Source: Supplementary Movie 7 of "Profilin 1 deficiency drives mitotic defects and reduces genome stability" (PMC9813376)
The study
The authors inactivate PFN1, the gene for the small actin-binding protein Profilin 1, in cultured human and mouse cells and in mice, and study cell division and the state of the nuclei and genome.

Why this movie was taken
It is one of two movies of homozygous PFN1 knock-out (PFN1-/-, CRISPR/Cas9) hTERT-RPE1 cells, a human non-transformed retinal pigment epithelial line; wild-type and heterozygous cells were filmed in the same way. The cells were not synchronised. They stably express H2B-mCherry (red, DNA) and EGFP-Tubulin (green, microtubules). Left panel: overlay of both channels. Right panel: the same field, DNA only. Widefield fluorescence, 20x objective, z-stacks of 12 planes 2.4 µm apart, every 2 min for about 19 h; played at 10 frames per second. The printed clock reads hours:minutes:seconds and runs from 00:00:00 to about 19:06:00. No scale is given.

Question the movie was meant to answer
How do the DNA and microtubules of cells without Profilin 1 behave over time, and what becomes of the cells that divide?

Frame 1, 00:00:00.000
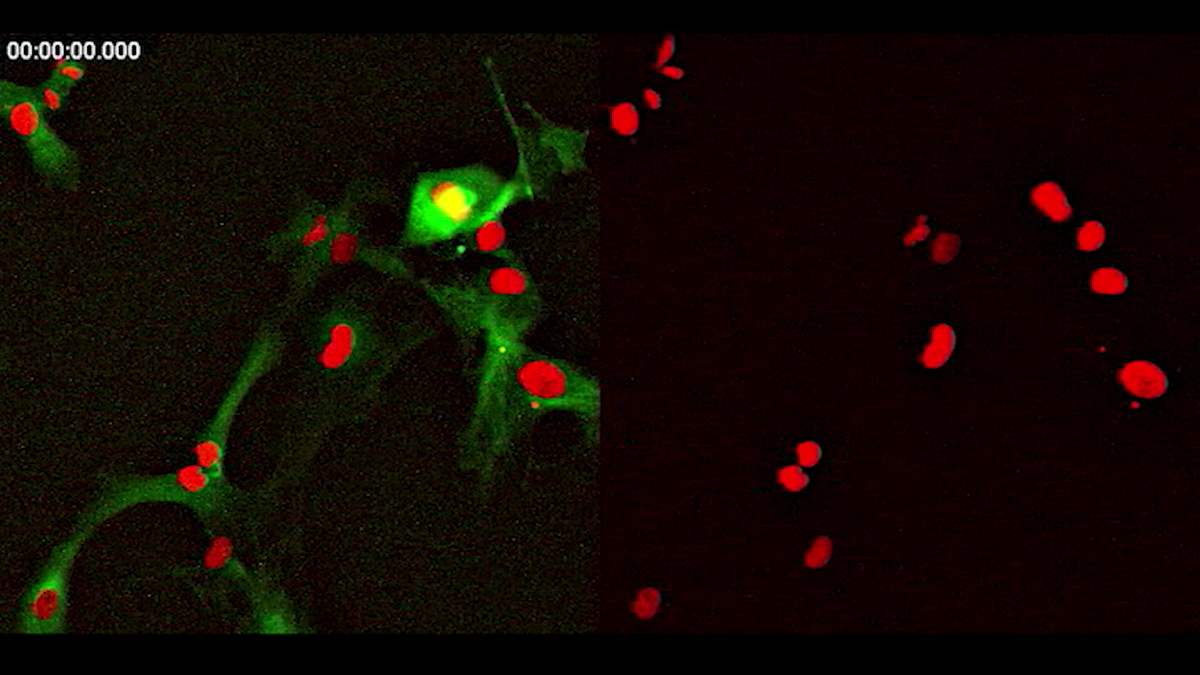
These RPE1 cells are human epithelial cells that normally spread on the dish in interphase, then round up, build a bipolar spindle, separate their chromosomes and pinch in two. Profilin 1 binds actin monomers, recharges them with ATP and hands them to formins, which build the filaments of the cell cortex and the contractile ring. Without it, mitotic rounding, cleavage or the final separation of daughters could falter, and spindle or chromosome errors could follow. Actin is not labelled here, so its role must be inferred from H2B-mCherry, which reports chromatin, and EGFP-Tubulin, which reports microtubules.

At the start most cells appear to be in interphase: tubulin fills spread or drawn-out cell bodies, some with long, thin extensions, and I see no clear spindle or metaphase plate. The nuclei are already abnormal in several cells. One is bean-shaped, another small and lobed, and the large nucleus at the edge of the group has small H2B-positive bodies nearby, probably micronuclei left by earlier faulty divisions, although debris is possible. Two small nuclei lie touching in one drawn-out strand with a short tubulin-bright bar between them. The bar looks like a midbody, so these are probably daughters of a division that has just finished, though a shared cytoplasm is possible. The brightest cell probably just expresses more EGFP-Tubulin, since expression varies widely between neighbours.

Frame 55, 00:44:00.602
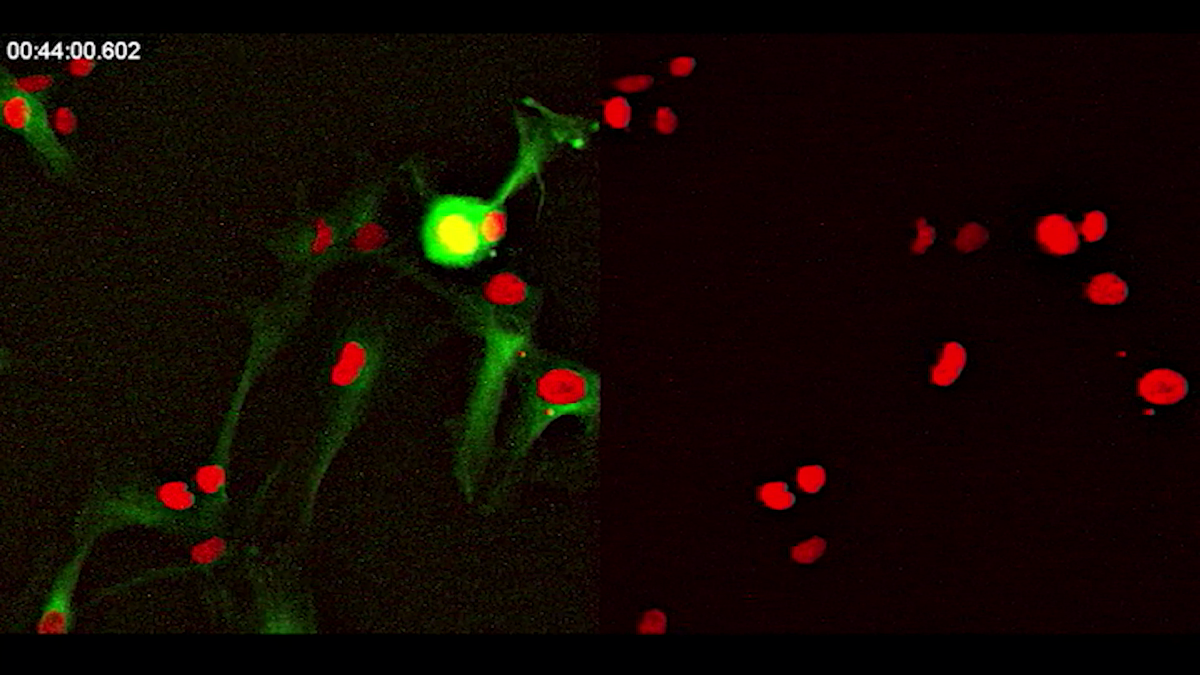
The brightest cell is rounding up, probably on its way into mitosis. Over about 20 to 30 minutes it changes from a spread, angular body to a compact ball, and its tubulin signal intensifies, at least partly because the cytoplasm is now thicker. Its H2B mass becomes rounder and brighter, but I see no spindle or metaphase plate, so prophase or prometaphase is a guess; detachment or early death could also round a cell. If this is mitosis, cortical contractility and adhesion release still work well enough without Profilin 1 to round it. A tubulin-rich process still joins its edge, either an unretracted extension or a neighbour's arm, and a second nucleus now lies against or over it, so ownership is unclear.

Elsewhere the cells crawl and stretch in interphase. The small H2B bodies travel with the large nucleus, favouring micronuclei over debris. The two touching nuclei move apart and each grows by about a fifth to a third, while the tubulin-bright bar between them fades and a neighbouring nucleus keeps its size. Such swelling is expected of daughter nuclei in early G1, so a division had probably ended just before filming. One of the two is notched.

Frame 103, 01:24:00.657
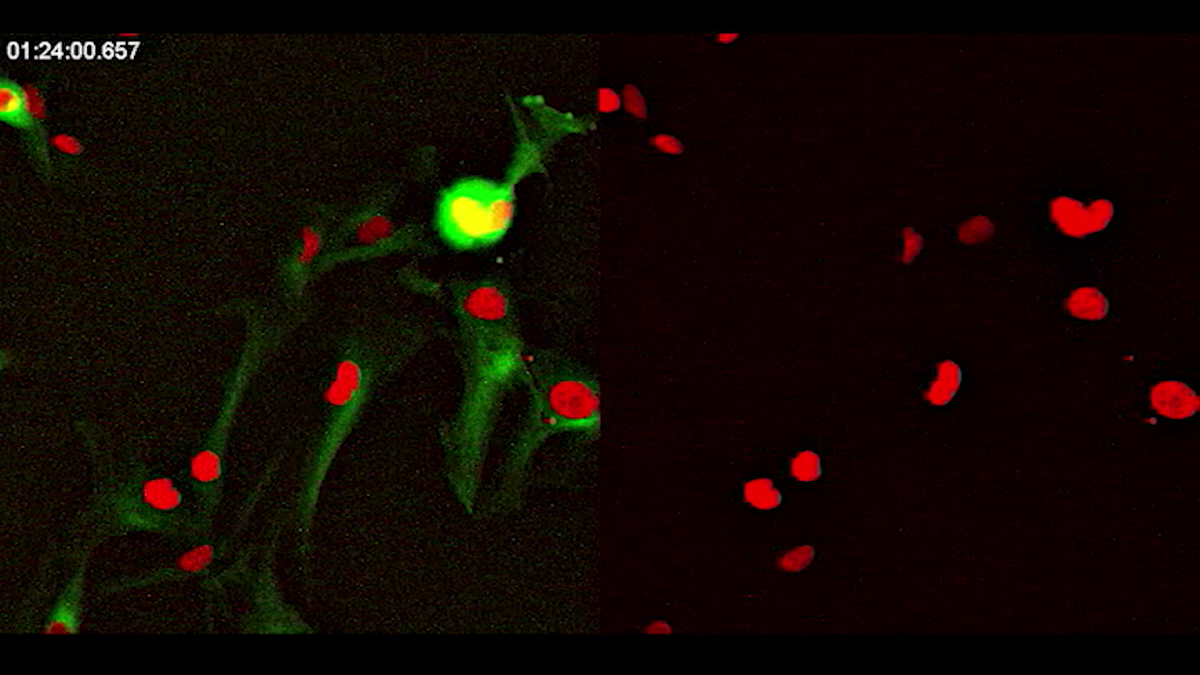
The rounded cell has stayed round for another 40 minutes with no visible division: no metaphase plate, no separating chromatids and no furrow. If it is in mitosis, it is slow, since RPE1 cells usually go from nuclear envelope breakdown to anaphase in roughly 20 to 40 minutes. A delay would fit a spindle checkpoint waiting on unattached chromosomes, but the intense tubulin signal could hide a spindle, and a late G2 cell or a detached, dying one would also stay round.

The smaller nucleus at its side has come to overlap the main H2B mass, giving a two-lobed outline. Either one binucleate cell is drawing its nuclei together as it rounds, or a neighbour's nucleus has slid over or under it; a z-stack shown flat cannot separate these. The tubulin-rich process still joins the ball, so retraction is incomplete or the process belongs to that neighbour.

At the field edge another cell becomes compact and tubulin-bright, perhaps starting to round. The paired nuclei drift further apart and keep swelling, now a third to a half larger than at the start, as daughters in early G1 would. The probable micronuclei still accompany the large nucleus.

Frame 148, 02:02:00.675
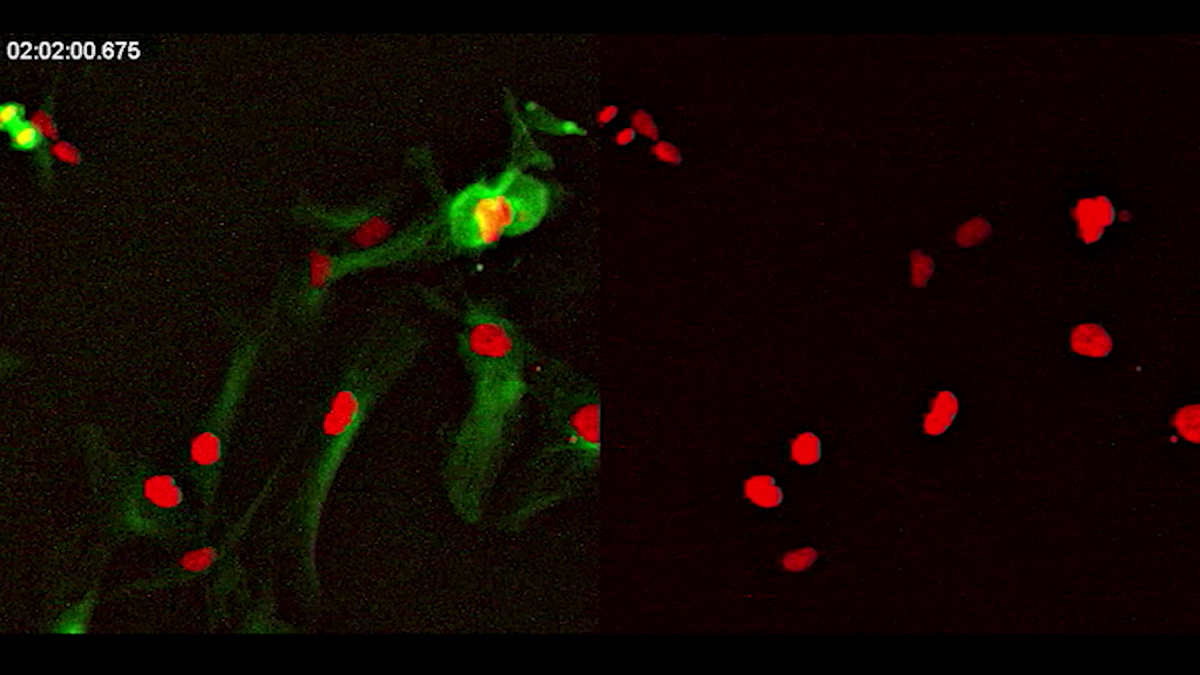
The long-rounded cell now appears to leave mitosis badly, while the other rounding cell separates its chromosomes. The first stays a ball until about 01:36, then reshapes within roughly 15 minutes into two tubulin-filled lobes with a constriction between them. That points to mitosis rather than simple detachment, and suggests some cortical contractility remains without Profilin 1, although severe blebbing could look similar.

Its chromatin does not part cleanly. At 01:50 the H2B mass has an arm toward each lobe, plus a third part that may be the overlapping nucleus. By 02:02 most H2B sits in one clump near the constriction, with only a small, faint body in the second lobe, perhaps a lagging chromosome or future micronucleus. Tubulin is dimming as the lobes flatten, consistent with mitotic exit.

In the corner cell, a bar of chromatin at 01:56 becomes two masses by 02:02, with tubulin between them: anaphase, so chromosome separation remains possible in these cells. Whether either pair of daughters separates is still open.

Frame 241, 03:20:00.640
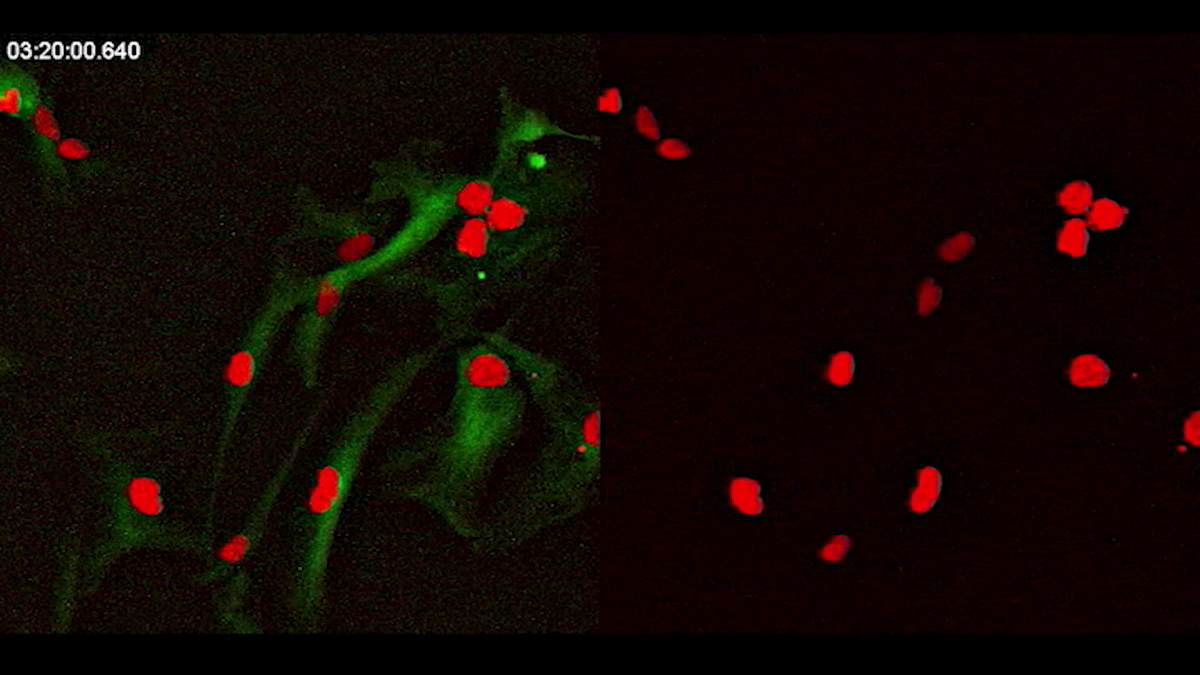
The long-rounded cell has left mitosis and respread, and its H2B clump resolves into three sizeable, touching nuclei. Tubulin fades within about 25 minutes as the lobes flatten and their constriction disappears, while the nuclei become distinct between about 02:42 and 03:06. The earlier clump was therefore probably several overlapping chromatin masses rather than one unseparated set. One nucleus may belong to the neighbour whose tubulin-rich process reaches the cluster. The other two could then be sister nuclei in one cell after furrow regression, which would fit a weak actin ring, or two daughters lying together. A trinucleate cell is also possible, because I cannot see the cell borders. The small faint body closes on one nucleus by about 02:30 and leaves it with a bud.

The corner cell goes on to cleave: from about 02:06 to 02:16 its two tubulin-rich halves are joined only by a thin, curved tubulin thread, an intercellular bridge. The chromatin masses then come back together, but a short tubulin bar stays beside them until about 03:00, as a midbody would. They look more like two daughters respreading against each other than a binucleate cell, though the field edge cuts them off.

A compact tubulin-positive body without H2B near the cluster may be a cytoplasmic fragment. The two young daughters present at the start now sit in separate cell bodies.

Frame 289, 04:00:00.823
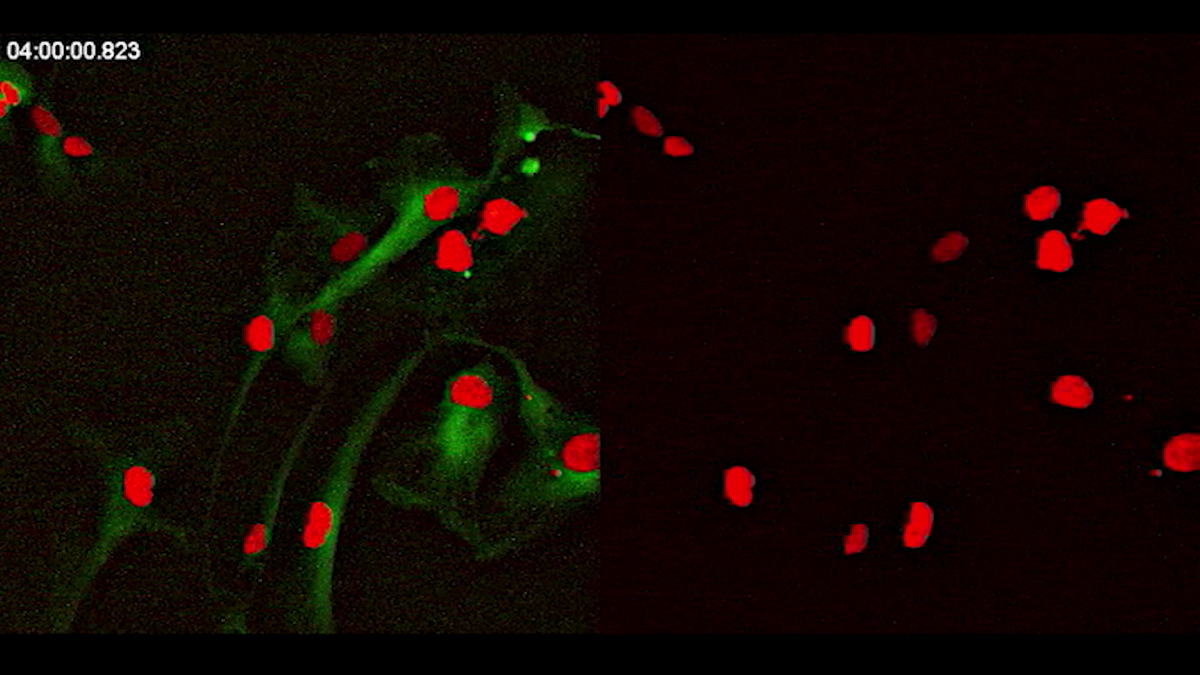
The trio of nuclei is sorting out which cells they belong to. The upper one moves away with the tubulin-rich elongated cell, so it is probably the neighbour's, making a trinucleate cell less likely. The other two remain close in a faintly tubulin-positive area, with no visible border between them. They still fit sister nuclei sharing one cytoplasm after failed cleavage, or two poorly separated daughters.

As they part, small H2B bodies appear in the gap. These are probably micronuclei or remnants of a chromatin bridge, and they would fit the messy segregation seen earlier. One nucleus also keeps a pointed bud, so its shape was not restored on mitotic exit.

The corner cell's two chromatin masses stay pressed together, which fits respread daughters lying against each other; furrow regression is not excluded because the field edge hides the borders. The large nucleus entering at the field edge keeps its small satellite; the more distant body lies along that cell's tubulin-positive arm, so it may belong there. No new division is visible.

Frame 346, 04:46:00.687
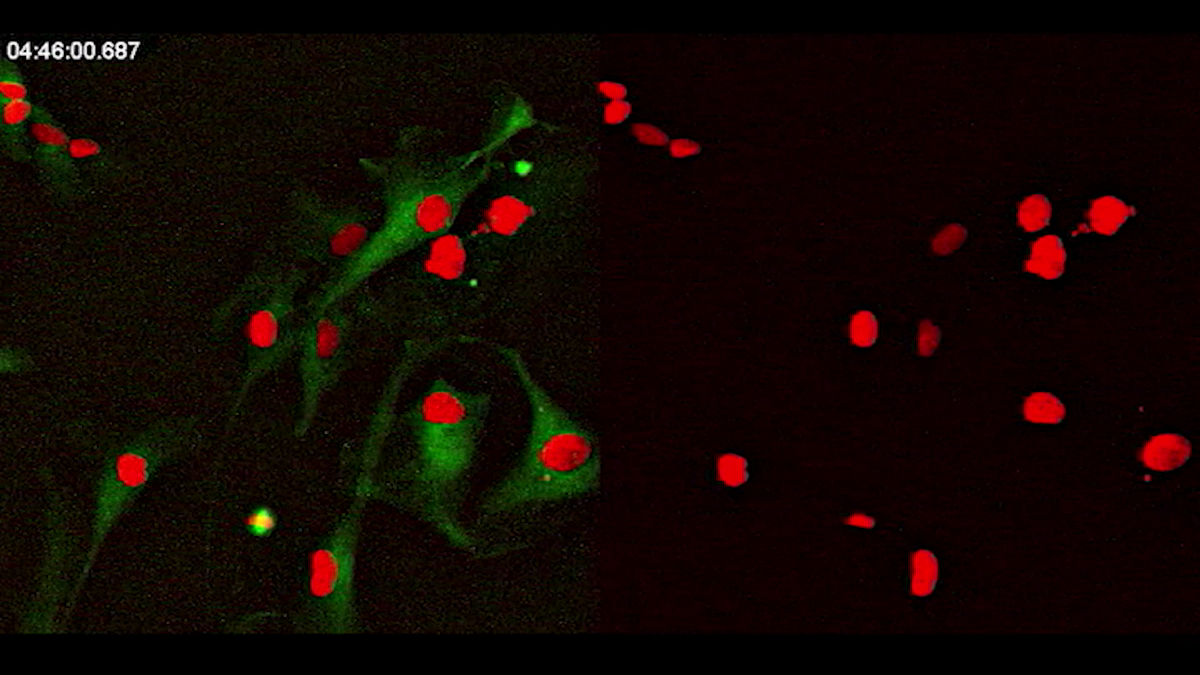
The small, lobed-nucleus cell on the long thin process rounds up for mitosis and builds a spindle. Between about 04:22 and 04:32 its process vanishes and it becomes a tiny tubulin-bright ball. Its H2B gathers into an irregular cluster, then by about 04:40 into a compact bar with tubulin on both sides, as a metaphase plate sits between spindle poles. The whole ball is no larger than a neighbour's nucleus, far smaller than the cell that rounded earlier, so it may be a small cell; apoptotic shrinkage is less likely because the chromatin forms one aligned bar and does not fragment. Cells without Profilin 1 can therefore round and align chromosomes within minutes.

The corner cell's chromatin has resolved into two distinct, adjacent nuclei. The thin bridge seen after its anaphase argues that they belong to two daughters, but the field edge still hides their borders.

The other post-mitotic pair stays close, with its bud and the small H2B bodies in the gap persisting, so these are not brief mitotic debris. The large-nucleus cell crawls into view with both small bodies inside its tubulin-positive area, strengthening the micronucleus reading.

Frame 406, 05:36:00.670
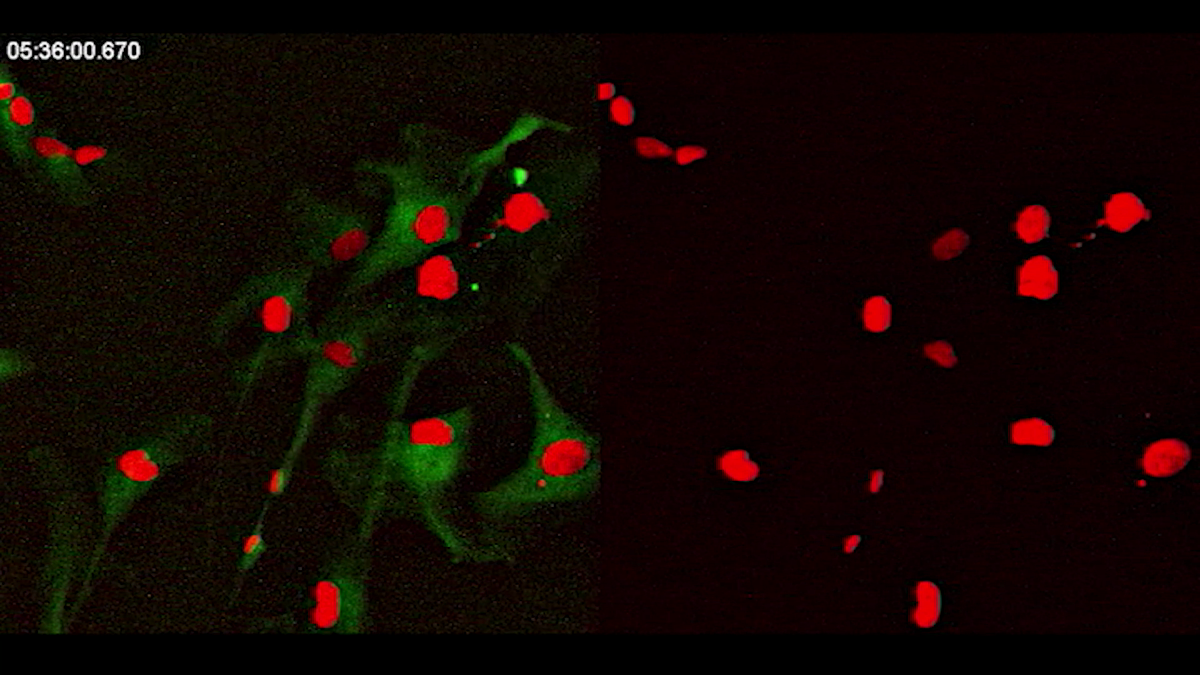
The tiny cell completes anaphase and cleaves. Its metaphase plate persists at 04:54, and by 05:04 it has split into two parallel chromatid masses with tubulin between them. That puts anaphase roughly 25 to 40 minutes after rounding, a normal pace for RPE1, with no lagging chromatin visible at this resolution. By 05:20 the daughters move apart along the division axis, joined by a thin tubulin thread, probably the intercellular bridge left after furrowing. So at least this cell without Profilin 1 can segregate its chromosomes and apparently cleave. The thread remains at 05:36, so abscission is not shown, and the upper daughter now meets a neighbour's process.

The two nuclei from the long-rounded cell drift further apart, and the H2B bodies between them stretch into a beaded line from one nucleus toward the other. That strengthens the chromatin-bridge interpretation and leans toward two poorly separated daughters, though shared cytoplasm remains possible.

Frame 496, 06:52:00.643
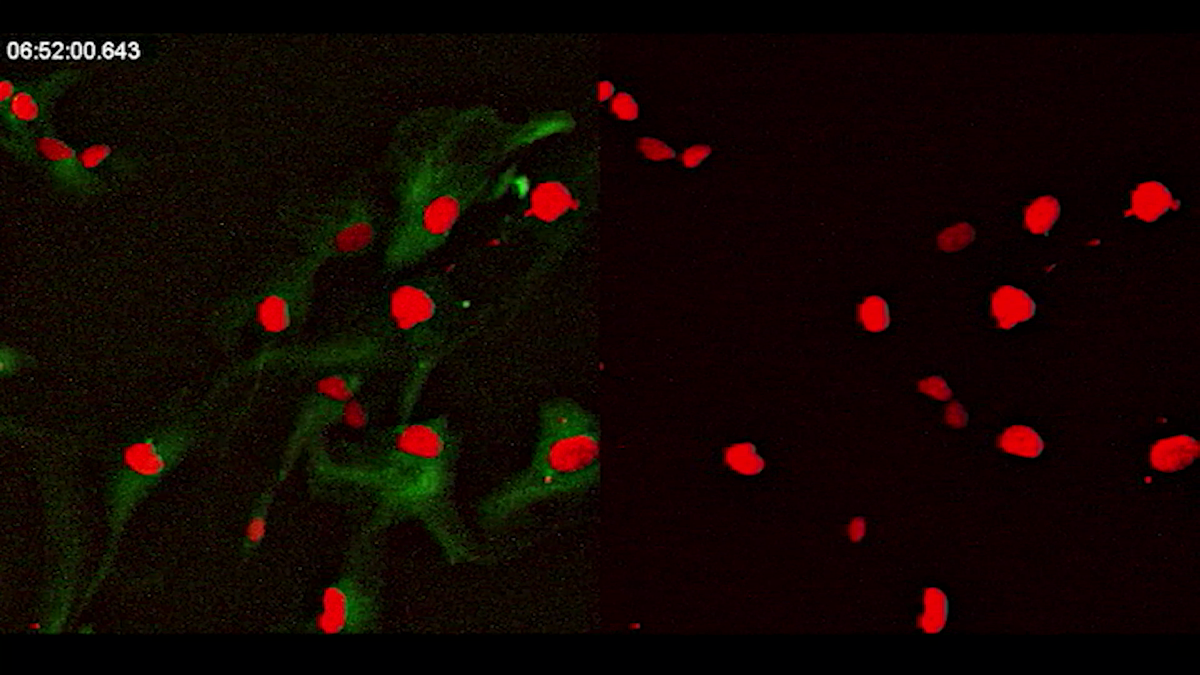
The two sister nuclei of the long-rounded cell are now clearly pulling apart, which favours two daughters crawling away from each other over one binucleate cell. Their spacing grows steadily by more than half, and the H2B bodies between them spread from a short cluster into separate, elongated specks that stay on the line joining the nuclei. A faint H2B thread is just detectable between the specks around 06:06 to 06:36, so they are thick parts of a thin chromatin bridge and not loose micronuclei. By 06:52 the middle is too faint to follow, but the bridge may still be intact, about five hours after mitotic exit, and would be expected to hinder abscission. The upper nucleus has pointed projections on both sides, one facing the bridge, as if tugged.

The tiny cell's tubulin thread thins and is gone by about 05:50, some 50 minutes after anaphase, as expected if its daughters have been cut apart, though a bridge too thin to see could remain. The upper daughter climbs along the neighbour's process until its nucleus lies against the neighbour's. Both daughter nuclei round out and the upper one dims, consistent with chromatin decondensing in G1.

